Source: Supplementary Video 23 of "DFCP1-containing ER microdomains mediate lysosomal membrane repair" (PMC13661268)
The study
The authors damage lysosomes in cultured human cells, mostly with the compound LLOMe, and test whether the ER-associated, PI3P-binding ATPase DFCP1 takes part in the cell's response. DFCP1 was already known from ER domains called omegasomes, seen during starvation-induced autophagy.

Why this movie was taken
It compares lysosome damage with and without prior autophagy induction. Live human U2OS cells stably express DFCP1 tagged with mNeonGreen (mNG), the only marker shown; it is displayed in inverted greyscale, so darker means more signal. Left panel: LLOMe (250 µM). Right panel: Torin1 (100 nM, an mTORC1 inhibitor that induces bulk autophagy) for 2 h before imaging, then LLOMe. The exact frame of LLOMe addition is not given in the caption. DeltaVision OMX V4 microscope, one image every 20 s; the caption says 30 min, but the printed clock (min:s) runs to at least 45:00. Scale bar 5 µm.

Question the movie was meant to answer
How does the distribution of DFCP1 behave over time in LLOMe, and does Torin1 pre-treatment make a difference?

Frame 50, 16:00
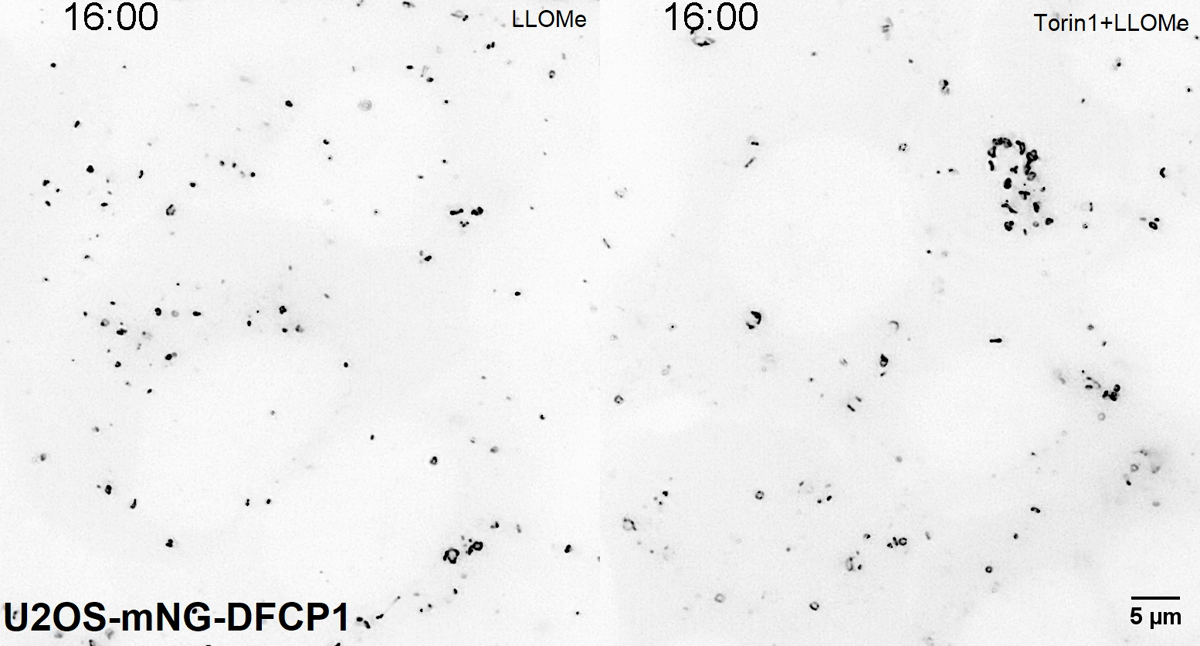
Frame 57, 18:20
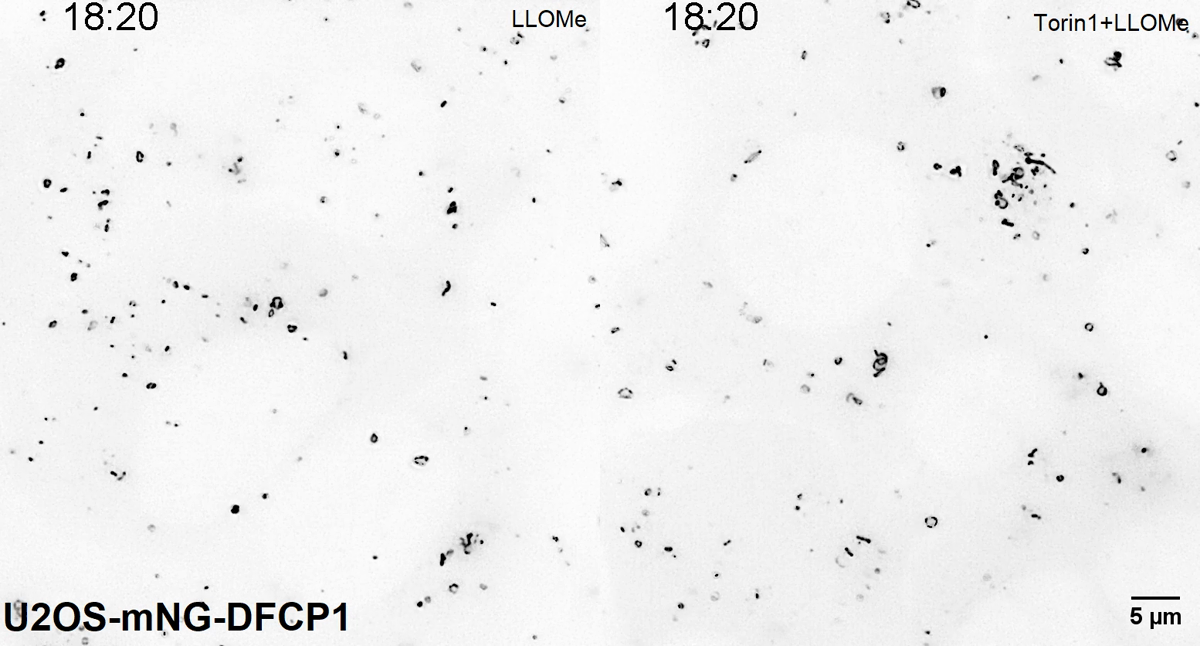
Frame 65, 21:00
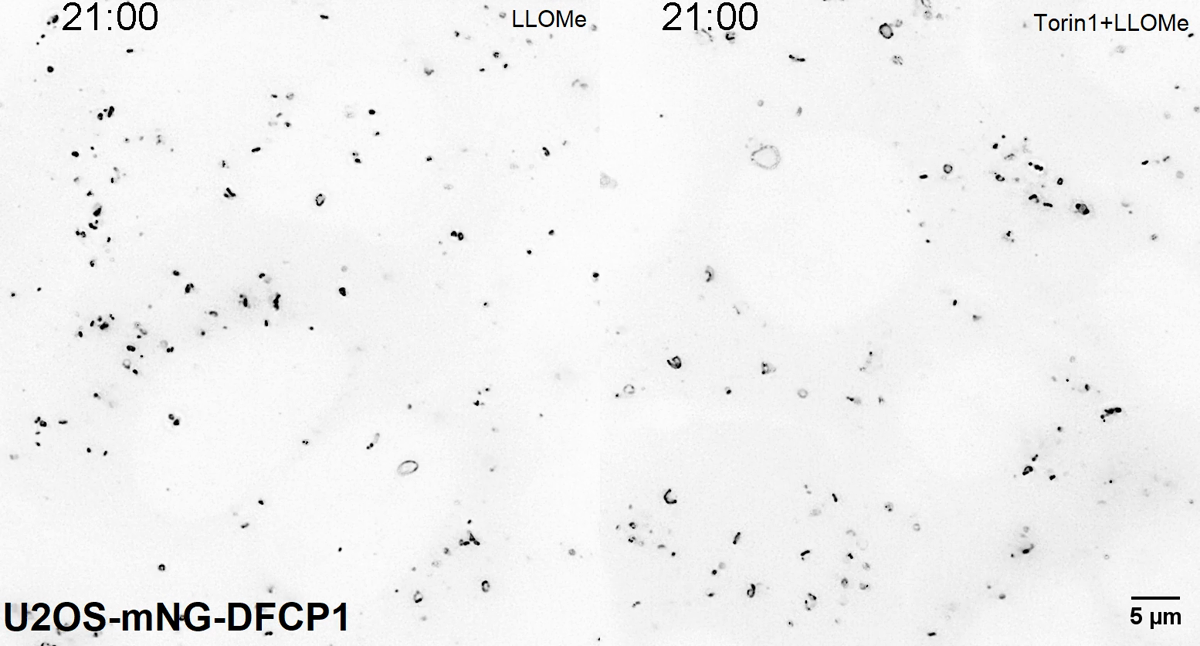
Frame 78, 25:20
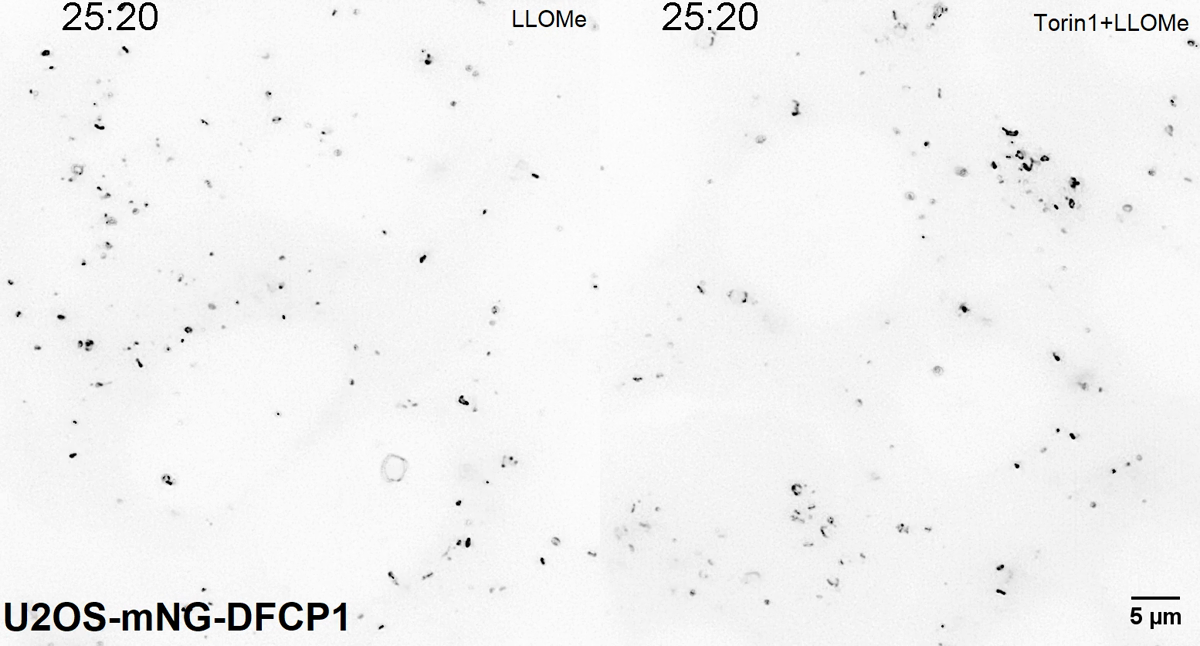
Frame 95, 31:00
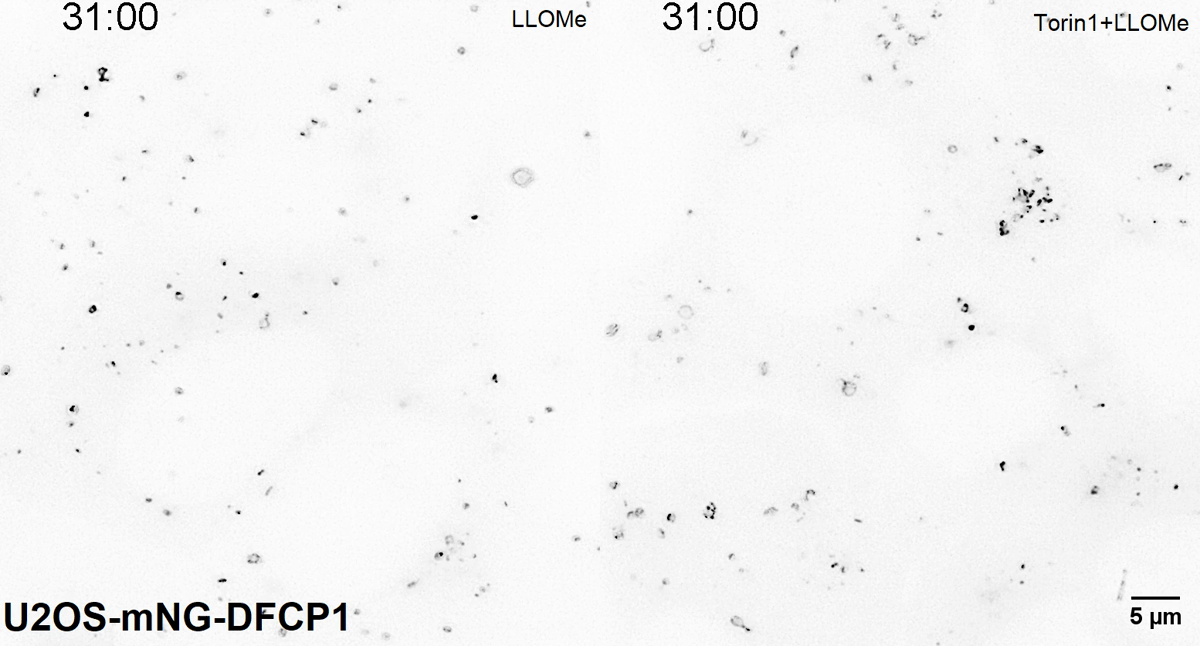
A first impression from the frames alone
Wide DFCP1 rings pale as they widen, then collapse to dense foci, as if DFCP1 were gathered rather than released. Seen: three rings about 2-3 µm across are thin and pale at full width (21:00, 21:40, 25:20, 31:00). The notes record each contracting to compact dense foci before vanishing, one within a single 20 s step after more than six minutes as a ring. The Torin1 ring is angular at 20:20 and round by 21:00. Known: omegasomes are usually nearer 1 µm, and DFCP1 ATPase activity aids their constriction. Inference: a roughly fixed amount of DFCP1 may spread over a growing membrane and then be pulled together, with release as a separate last step. The abrupt collapse suggests a threshold event, such as sealing around cargo or loss of a swollen vesicle. Size and speed look unlike the small baseline omegasomes.

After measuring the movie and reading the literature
Wide DFCP1 rings lose protein while collapsing
After lysosome damage, four unusually wide (about 2.7-4.7 µm) rings of the protein DFCP1 each shrank to dots within one to two minutes, and in all four most of the visible signal was lost during the shrinking, so the protein does not seem to be fully gathered first and released only afterwards.

DFCP1 marks ER domains that open into rings (omegasomes) and later constrict. The first reader saw three very wide rings after LLOMe and proposed that a fixed amount of DFCP1 spreads, is pulled together, and is released only as a last step. Two limits come first: no volume imaging exists, so protein leaving the focal plane cannot be excluded, and no marker shows what the wide rings enclose.

Three of three rings are real. Ring A grows from 1.6 to 3.15 µm over about eight minutes, pinches for about a minute into a double loop, reopens, then becomes a crumpled patch in one 20 s step and a dot within 60 s. Ring B reaches 2.65 µm and ring C, with Torin1, 3.5 µm; each falls to small foci in about 60-100 s, though C leaves a small ring. A fourth ring, D (4.4-4.7 µm), appears in one of five other movies opened and collapses in about 80 s. None was found in that movie's VPS34-inhibitor panel, but the detector is too insensitive for this to count for much.

'Paler as wider' holds cleanly in one ring of four, B. A halves its signal in one step at constant size, then recovers; C gains total signal on opening; D darkens, partly by coming into focus.

The fixed-pool reading fails the reader's own test. Across collapse, signal falls steeply with diameter in four of four rings (log-log slopes 1.4, 2.2, 1.8, 1.9; zero if conserved), while other structures barely change. In D local density rises as the total falls by about 70%. Some measurements speak the other way: in the first collapse step A and B lose only about 10% while shrinking by a fifth to a third, and B's widening is near-conserving. Brief gathering may therefore precede most of the loss in those two, but it overlaps with loss and does not explain C or D.

The best explanation is an oversized omegasome-like domain constricting over a large body while DFCP1 leaves. In the one VPS13C-labelled event a smaller DFCP1 ring vanishes while the vesicle stays. The cause of collapse is untested.

The source text describes dynamic ring- and cup-shaped domains and DFCP1 exchange, but no giant rings or collapse measurements; its figures could not be viewed. The nearest known paper already shows DFCP1 rings expanding, constricting and fading. What remains new is the size and the signal-diameter measurement in four rings.

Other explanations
1. Fixed pool, gathered, released last (first reader): about 10%. For: dense foci; B's widening slope of -0.3; modest loss in the first collapse step of A and B. Against: loss across collapse in 4 of 4 rings, signal gain while widening in C and D, A's half-loss at constant diameter, C's loss before it shrinks.
2. Tilt or exit from the focal plane as the main cause: about 15%, and a likely contributor. For: no projection found in the Methods passages for these movies; D starts blurred and keeps one blurred side; loss is steeper than ring length. Against: walls crumple into sharp foci and panel sharpness is steady for A and D. Not excluded.
3. Bursting or deflation of a swollen vesicle: about 10%. For: abrupt, angular shapes (A f79, D f105-106). Against: one smaller VPS13C-marked body outlives its DFCP1 ring. No lumen marker.
4. Bleaching, splice or display scaling: under 2%; neighbours nearly steady.

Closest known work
Nearest: PMC10329651 (Nahse 2023, opened), mNG-DFCP1 in U2OS under starvation: expansion, maturation, ATPase-dependent constriction, DFCP1 disappearing at the collapsed omegasome; mean lifetime about 330 s. Same cycle. Differs: trigger, and mutant rings that stall at about 0.8 µm suggest much smaller rings; no integrated-signal scaling in the parts read. Left as new: the size (2.7-4.7 µm) and the signal-diameter measurement, in four rings.
PMC9562894 (opened): maximum about 1 µm; phagophore nearly closed before collapse.
PMC6739445 (opened): DFCP1 moves discontinuously round mitochondrial cargo; several omegasomes coalesce.
PMC10761139 (abstract only): ATPase mutations inhibit constriction.

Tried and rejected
Automatic hole detector: first version failed its positive control, second only partly sensitive; used to find D and as weak evidence of absence. Fixed pool tested by log-log slope and fixed-circle integrals: not supported. Focus step, bleaching and saturation checked. Fixed circles for D at f103-104 and f109-112 appear to include a neighbouring dot (rebound to 4-5k), so tracked totals were used. A sixth movie and a figure would not open.

